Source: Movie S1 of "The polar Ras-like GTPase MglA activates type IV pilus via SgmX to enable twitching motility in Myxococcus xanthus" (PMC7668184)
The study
The authors label pilin, the protein subunit of type IV pilus filaments, in living M. xanthus cells and use genetics and microscopy to ask how the pilus machines used for twitching (social) motility are regulated.

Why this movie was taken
It is part of the basic description of the labelling method, in an otherwise wild-type background. Strain RM384 (DZ2) carries its normal pilA gene plus a second copy, pilA-D71C, expressed from the pilA promoter at the Mx8 phage attachment site. The added cysteine in this pilin reacts with a maleimide dye (Alexa Fluor 488) supplied from outside the cell; excess dye is washed away. Cells are in a microfluidic channel on glass coated with carboxymethylcellulose. Single panel, greyscale TIRF fluorescence (brighter means more labelled pilin, seen close to the glass). One frame every 2 s for 72 s, with the time printed in each frame. Scale bar (white, top right of the first frame) 2 µm.

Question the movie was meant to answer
Where is labelled pilin seen on the cells, and what do the labelled material and the cells do over time?

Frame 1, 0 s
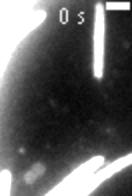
These rod-shaped M. xanthus cells twitch by means of type IV pili, thin PilA filaments that, as known from other work, are built at the leading pole. There, a machine spanning both membranes draws pilins from the inner membrane: the ATPase PilB drives polymerization out through the PilQ secretin, and PilT drives depolymerization, returning subunits to the membrane. A pilus that extends, sticks to the substrate or a neighbour and retracts pulls its cell forward. Here PilA-D71C is made alongside normal PilA, so filaments are probably mixed, with dye only on the cysteine-bearing subunits. The movie can therefore ask where pili emerge, whether they extend and retract, and whether retraction moves the cell.

At this moment the label is overwhelmingly on the cell bodies: a lone rod about 6 µm long and its clustered neighbours are bright along their whole length. This would fit a pool of labelled pilin in the envelope, although maleimide can also react with other exposed thiols, and the saturated signal hides any polar enrichment. No cell has a filament I can identify at its poles, including the one pointing into the open area in the close-up. Pili may be absent, too dim, or outside the shallow TIRF field. The faint specks and dim patch on the glass could be shed material, but one frame cannot tell, nor can it show movement.

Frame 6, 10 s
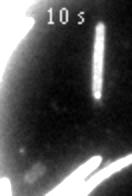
The lone cell is moving and building pili at its leading pole. Labelled filaments sprout only there: a short stub at 2 s, then by 6–8 s at least two thin fibres about 1 µm long, splayed from the tip. Dyed PilA-D71C is therefore being assembled into filaments, and several pili can be out at once. By 10 s they are gone, within one 2 s interval, leaving a bright spot at the pole. Fast PilT-driven retraction would fit, with pilin returning to the envelope or short stubs bunched at the pole, although breakage or swinging out of the TIRF field is possible.

The cell advances about 1.7 µm, pole first, while specks on the glass stay put. Its speed is fairly steady, roughly 0.17 µm/s, and shows no jump as the fibres vanish, so retraction is not yet tied to the pull; gliding, the other M. xanthus motility system, could contribute. Body signal fades, probably by bleaching, unmasking the polar spot. Some clustered cells also draw back.

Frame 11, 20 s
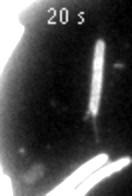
The lone cell is extending pili again from its leading pole. Only fuzzy stubs splay there until 16 s; by 18 s a thin straight fibre reaches almost 2 µm ahead, and by 20 s it is slightly longer, beside a shorter one angled to the side. This fits PilB-driven assembly, though a filament swinging into the TIRF field could also appear suddenly. The bright spot at this pole is gone at 18 s, as the long fibre appears, but is back at 20 s with the fibre still out. It could be bunched stubs or a pilin cluster at the active pole; its coming and going does not decide between them.

The cell moves at about 0.16 µm/s until 18 s with no long pilus visible, then barely advances while the fibre lengthens. Short or unlabelled pili, or gliding, could explain the earlier travel; extension alone should not pull. No retraction stroke is visible yet.

A loose labelled object drifts past the cell's flank, faint and smeared from 14 to 18 s and sharp as a rod about 1 µm long at 20 s. It is attached to no visible cell and may be a shed pilus or envelope fragment. It comes from outside the field's edge rather than from this cell's pole, so it does not show that this cell's fibres break off.

Two clustered neighbours slide in opposite directions.

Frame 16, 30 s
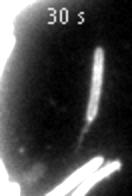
The lone cell loses one long pilus and builds another from the same pole. The roughly 2 µm fibre vanishes between 20 and 22 s, leaving stubs and a brighter pole. If PilT retracted it, depolymerization ran at about 1 µm/s or more, yet the cell moved only 0.1–0.2 µm, so the pilus was probably not anchored. Breakage or leaving the TIRF field remains possible.

From 24 s the pole sends a new filament out at a different angle, which lengthens progressively from about 1.1 µm to 2.6 µm by 30 s, supporting assembly at roughly 0.25 µm/s better than a sudden swing into view. A second, shorter fibre splays at 26 s and may later lie alongside the first.

The cell creeps at only about 0.06 µm/s. At 30 s its front bends toward the filament, perhaps an early pull or gliding-based steering. The drifting fragment is gone by 22 s, so it never stuck to the glass. Both clustered neighbours now draw back.

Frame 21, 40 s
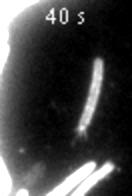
The lone cell loses its long pilus and replaces it with short ones at the same pole. The filament peaks near 3 µm and looks straighter at 32 s, has shortened to about 2.3 µm and faded at 34 s, and is gone by 36 s. Between 32 and 34 s its tip draws back toward a pole that moves only a little, and the cell advances only about 0.1 µm as the rest vanishes. PilT disassembly of a pilus with no effective anchor would look like this; straightening alone does not prove tension. Breakage or leaving the TIRF field remains possible.

A side stub seen at 34 s reaches about 1 µm by 36 s, probably by extension, though the long fibre could have folded or shortened into it. It too is gone by 38 s, and new fibres splay out by 40 s: pili keep turning over at this pole.

The cell averages about 0.1 µm/s, fastest after 36 s with only short fibres visible. Its bend grows mostly earlier, from about 13° at 30 s to 22° at 36 s, toward the side where the long and then the side pilus lie, and persists at about 25° by 40 s. A sideways pull by pili would fit, but the bend does not relax when the long fibre is lost, so that fibre alone was not holding it. Both neighbours withdraw further, and one leaves a faint speck beside its tip, probably shed material.

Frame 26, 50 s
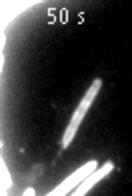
The lone cell speeds back up to about 0.17 µm/s, and for the first time a pilus shortens while its pole advances along it. The splayed stubs give way to one forward fibre, about 1.4 µm at 42 s and 2 µm at 44 s. It is near 1 µm by 46 s and slightly shorter at 48 s, while the pole moves up by roughly 0.7 µm. Along the cell's axis the fibre tip keeps about the same position, as an anchored, PilT-retracted pilus should. Yet the tip also shifts sideways by about 0.5 µm, along with the turning pole, so it was not firmly fixed to the glass: a slipping anchor, or retraction of a free fibre on a cell moved by other pili or gliding, fits as well. The cell was already moving before this shortening, and these may be different fibres.

The cell body loses its bend abruptly between 40 and 42 s, passing through a slight S-shape, and is straight and aligned nearer the fibre by 44 s. That is consistent with a pull from a new direction or release of an adhesion, as well as gliding-driven realignment.

A side pilus grows to about 1 µm by 48 s and is a stub by 50 s, when another forward fibre reaches about 1.7 µm, so extension and loss overlap at this pole. The two clustered neighbours pause.

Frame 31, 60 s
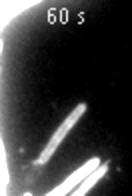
The lone cell makes its fastest advance yet, about 2.3 µm in 10 s, including the first clear lunge: between 54 and 56 s both poles jump roughly 0.9 µm together. Just before, its forward pilus shortens from about 1.7 µm to 1.2 µm by 52 s as the pole advances by about 0.5 µm, while the fibre tip stays within about 0.3 µm of the same place on the glass. This is the better fit so far to anchored PilT-driven retraction, though it rests on two frames. By 54 s only splayed stubs and a bright pole remain, so no single fibre can be tied to the lunge; a dim or unresolved pilus pulling, or sudden release of an adhesion, could explain it.

Gliding is unlikely to produce this burst. The lunge runs at about 27 µm/min, whereas reported averages for M. xanthus movement are about 4 µm/min [PMC4014417], and up to about 16 µm/min in one study of cells on glass [PMC6992375]. The cell then slows to about 0.15 µm/s, with another side stub at the pole by 60 s.

One clustered neighbour withdraws slightly, exposing a thin point at its tip, perhaps a pilus or tethered shed material; the other edges forward.

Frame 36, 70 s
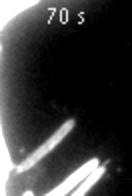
The lone cell steers toward the mass of cells ahead and reaches its edge, with pili still visible only at its leading pole. It pauses until 62 s while the short side pilus persists. The leading pole then advances at about 0.3 µm/s from 62 to 66 s and more slowly afterward, for a total of nearly 2 µm. The body swings roughly 10° toward the side the stub pointed to, bowing at 66 s and largely straightening by 68 s. A short anchored pilus pulling the nose first, with the body following, would fit. Retraction is not resolved, though, because the stub is lost in neighbouring glare as the gap closes, and the crowd's edge also shifts toward the cell. The pilus could be holding a neighbour or its matrix polysaccharide, a known pilus-binding partner.

One clustered neighbour withdraws further, exposing more of the thin thread at its tip while the thread's far end stays put. This supports a substrate-attached tether, either a pilus or shed envelope material.

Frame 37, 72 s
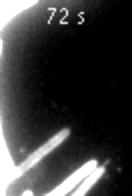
The lone cell makes a second fast advance and joins the crowd. Its trailing pole moves roughly 0.8 µm in 2 s, close to the earlier lunge. The slight bow left at 70 s straightens as the rear swings into line behind the front, as expected if the cell is pulled from its nose. The crowd's bright edge also spreads toward the cell and swallows about the front micrometre, so the nose has slid against or among neighbours that are themselves moving.

A short pilus retracting while anchored to a neighbour or its matrix would probably explain both the closing gap and the speed, which is too fast for gliding. A bright link bridged the gap at 70 s, but glare prevents calling it a pilus. Release of stored bending or a push from shifting neighbours could contribute.

The trailing pole still bears no visible pili, so throughout this movie the cell shows them only at its leading pole.

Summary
*M. xanthus* twitches by extending type IV pili, anchoring them and retracting them. As known from other work, PilB powers assembly and PilT powers disassembly. Here the lone cell repeatedly builds labelled, PilA-D71C-containing filaments, visible only at its leading pole, where a bright spot of label also comes and goes. Short splayed pili appear by 6–8 s and are gone at 10 s. A roughly 2 µm pilus is present at 18–20 s and lost by 22 s. Another grows at about 0.25 µm/s from 24 s to nearly 3 µm by 32 s, then shortens and disappears by 36 s. Neither long-pilus loss brings much movement, so those filaments were probably not anchored. At 44–48 s and 50–52 s, two apparent shortenings coincide with the pole advancing. The fibre tip stays nearly still in the second, as expected of anchored retraction, but slips sideways by about 0.5 µm in the first. Both poles lunge about 0.9 µm at 54–56 s, and the rear moves similarly at 70–72 s as the cell joins the crowd. It travels roughly 11.5 µm altogether, turning about 50°. Its body signal fades, probably by bleaching.

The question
The movie answers the question partly. Label lies along whole cell bodies, consistent with an envelope pilin pool, in thin filaments at the lone cell's leading pole (8, 20, 30, 40 and 48 s), and in the intermittent polar spot. In the study's companion movies, single Δ*pilB* and Δ*sgmX* cells have bright bodies but show no filaments and do not move, which supports reading the filaments as PilB-dependent pili. In two more of this strain, a polar filament or bright spot changes poles as the cell reverses, so the spot probably marks pilin gathered at the active pole. Without a cysteine-free control, the body signal cannot all be assigned to pilin. Filaments clearly appear, lengthen and vanish, several sometimes coexisting. Growth is best shown at 24–30 s. Retraction pulling the cell is suggested at 44–52 s, best at 50–52 s, but unproven: individual fibres cannot be followed with certainty at 2 s intervals, and breakage or leaving the TIRF field could hide them. The crowded cells are too bright to score for pili.

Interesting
Long pili seem unproductive, whereas faster travel often accompanies short or unresolved ones (22 and 36 s versus 54–56 s). Perhaps only anchored pili stay short under load. My confidence is low to moderate, from one cell. Faster imaging with force-sensing substrates, and a *pilT* mutant, would test this.

The cell bends slowly from 30 to 40 s, straightens abruptly by 42–44 s and turns about 50° in all, while its pili point in different directions. Competing pulls, with sudden release of an adhesion, could steer it and produce the lunges. The turning is clear, but the cause is uncertain. Removing gliding (for example, an *aglQ* mutant) and tracking pilus angle against turning, with a *pilA* deletion as control, would separate the contributions.

A clustered neighbour withdraws from a thin thread whose far end stays put (60–72 s), and a loose labelled fragment drifts past the lone cell at 14–20 s. Cells may leave behind pili or membrane: *M. xanthus* is known to form outer-membrane tubes and to deposit outer-membrane material in its trails [PMC3721248]. Shedding is plausible, but neither object is identified. Membrane co-staining and cysteine-free controls would distinguish pili from envelope material.

